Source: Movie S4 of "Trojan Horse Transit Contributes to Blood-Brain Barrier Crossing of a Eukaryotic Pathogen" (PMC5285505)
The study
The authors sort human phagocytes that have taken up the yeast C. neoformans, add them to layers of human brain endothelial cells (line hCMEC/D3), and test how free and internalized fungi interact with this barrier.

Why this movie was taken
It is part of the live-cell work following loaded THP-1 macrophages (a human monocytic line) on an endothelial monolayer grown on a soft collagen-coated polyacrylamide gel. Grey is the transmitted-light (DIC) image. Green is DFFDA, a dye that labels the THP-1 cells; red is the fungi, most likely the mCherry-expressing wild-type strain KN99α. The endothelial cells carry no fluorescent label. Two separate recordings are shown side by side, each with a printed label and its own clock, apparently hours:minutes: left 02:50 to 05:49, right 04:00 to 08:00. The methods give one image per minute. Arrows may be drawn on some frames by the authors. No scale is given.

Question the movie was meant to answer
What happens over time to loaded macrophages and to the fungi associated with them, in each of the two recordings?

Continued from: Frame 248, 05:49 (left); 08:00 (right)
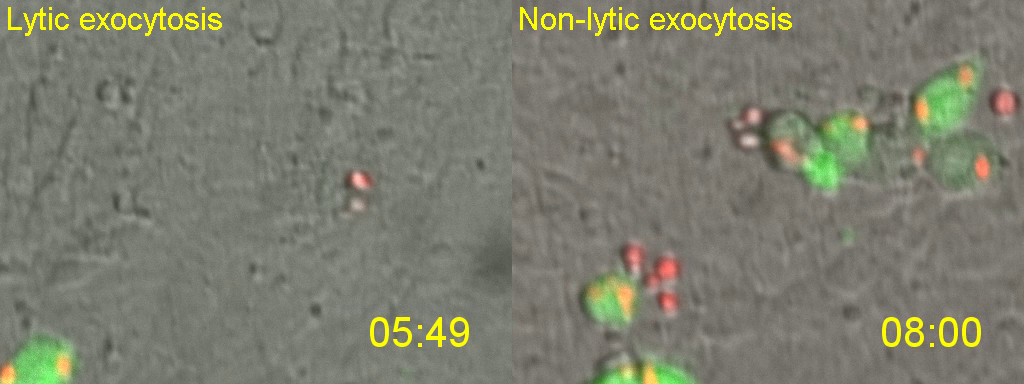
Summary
THP-1 macrophages carry *C. neoformans* on a brain endothelial layer. Known from other work, this yeast survives in phagosomes and can leave by killing its host, by expulsion when the phagosome fuses with the plasma membrane (PMC2920849), or by cell-to-cell transfer (PMC7692806).

In the lytic recording, a two-lobed fungus sits inside a dye-poor, rimmed body, almost certainly its host, which creeps slowly until 03:50. It leaves within one minute, between 03:53 and 03:54. The emptied body keeps a sharp border, rounds into a ring by 04:23, turns granular by 04:36 and fades by 04:46. The escaped pair lingers nearby, then creeps away after about 05:28.

In the non-lytic recording, a dim macrophage gathers its yeasts into a clump by 05:08. Between 06:05 and 06:08 it expels two bright yeasts and a smaller third, about half of its visible fungal signal. Its DFFDA does not drop during expulsion but falls to less than half by about 07:35, more than in the adjoining cell. It keeps a rounded outline until 08:00, with the expelled yeasts beside it. Neighbouring macrophages reshape and carry their cargo, while free yeasts drift past without clear uptake.

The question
The movie answers partly. Non-lytic release is the clearer case: yeasts are packed inside at 06:05, cross the margin at 06:06 to 06:07 and lie outside at 06:08, and the host still has an intact outline at 08:00. Release is partial, with no visible re-uptake.

Lytic release is less direct. The exit at 03:54 comes first, and breakdown is visible only from about 04:30 to 04:46, so the movie does not show rupture freeing the yeast. The host lacked clear DFFDA from the start, so the moment of membrane failure cannot be read, and death after expulsion would look similar. The fading does set it apart: in another recording from this study (Movie S6), an unlabelled endothelial host keeps its shape for about two hours after a non-lytic exit. Membrane fusion is not visible either. One event of each kind gives no frequency, and the unlabelled endothelium shows no readable response.

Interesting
1. The non-lytic host expels only about half of its cargo (06:05 to 06:08). Yeasts may occupy separate phagosomes, only one of which fused, or a shared phagosome may have closed again. Partial release is fairly certain; the cause is a guess. A LAMP1 reporter with confocal z-stacks, plus an outside-only fungal stain, would test it.

2. The expelled yeasts stay against their former host for nearly two hours and mostly follow it as its cluster shifts, without re-uptake. The yeast in Movie S6 also stays beside its former endothelial host. They may be tethered while resisting engulfment, perhaps through capsule. I am moderately sure of the association, less of a tether. Gentle flow, acapsular mutants and added opsonin could separate the possibilities.

3. Host DFFDA does not report escape route simply. The lytic host lacks clear dye before exit, and the surviving host is dim from the start and loses more dye only from about half an hour after release. Dye-poor cells could be leaky, weakly loaded or, as Movie S6 shows is possible, unlabelled endothelium. I am confident of the dimness and its decline, not the cause; thinning or focus may contribute. Propidium iodide with a stable macrophage membrane marker would test this.

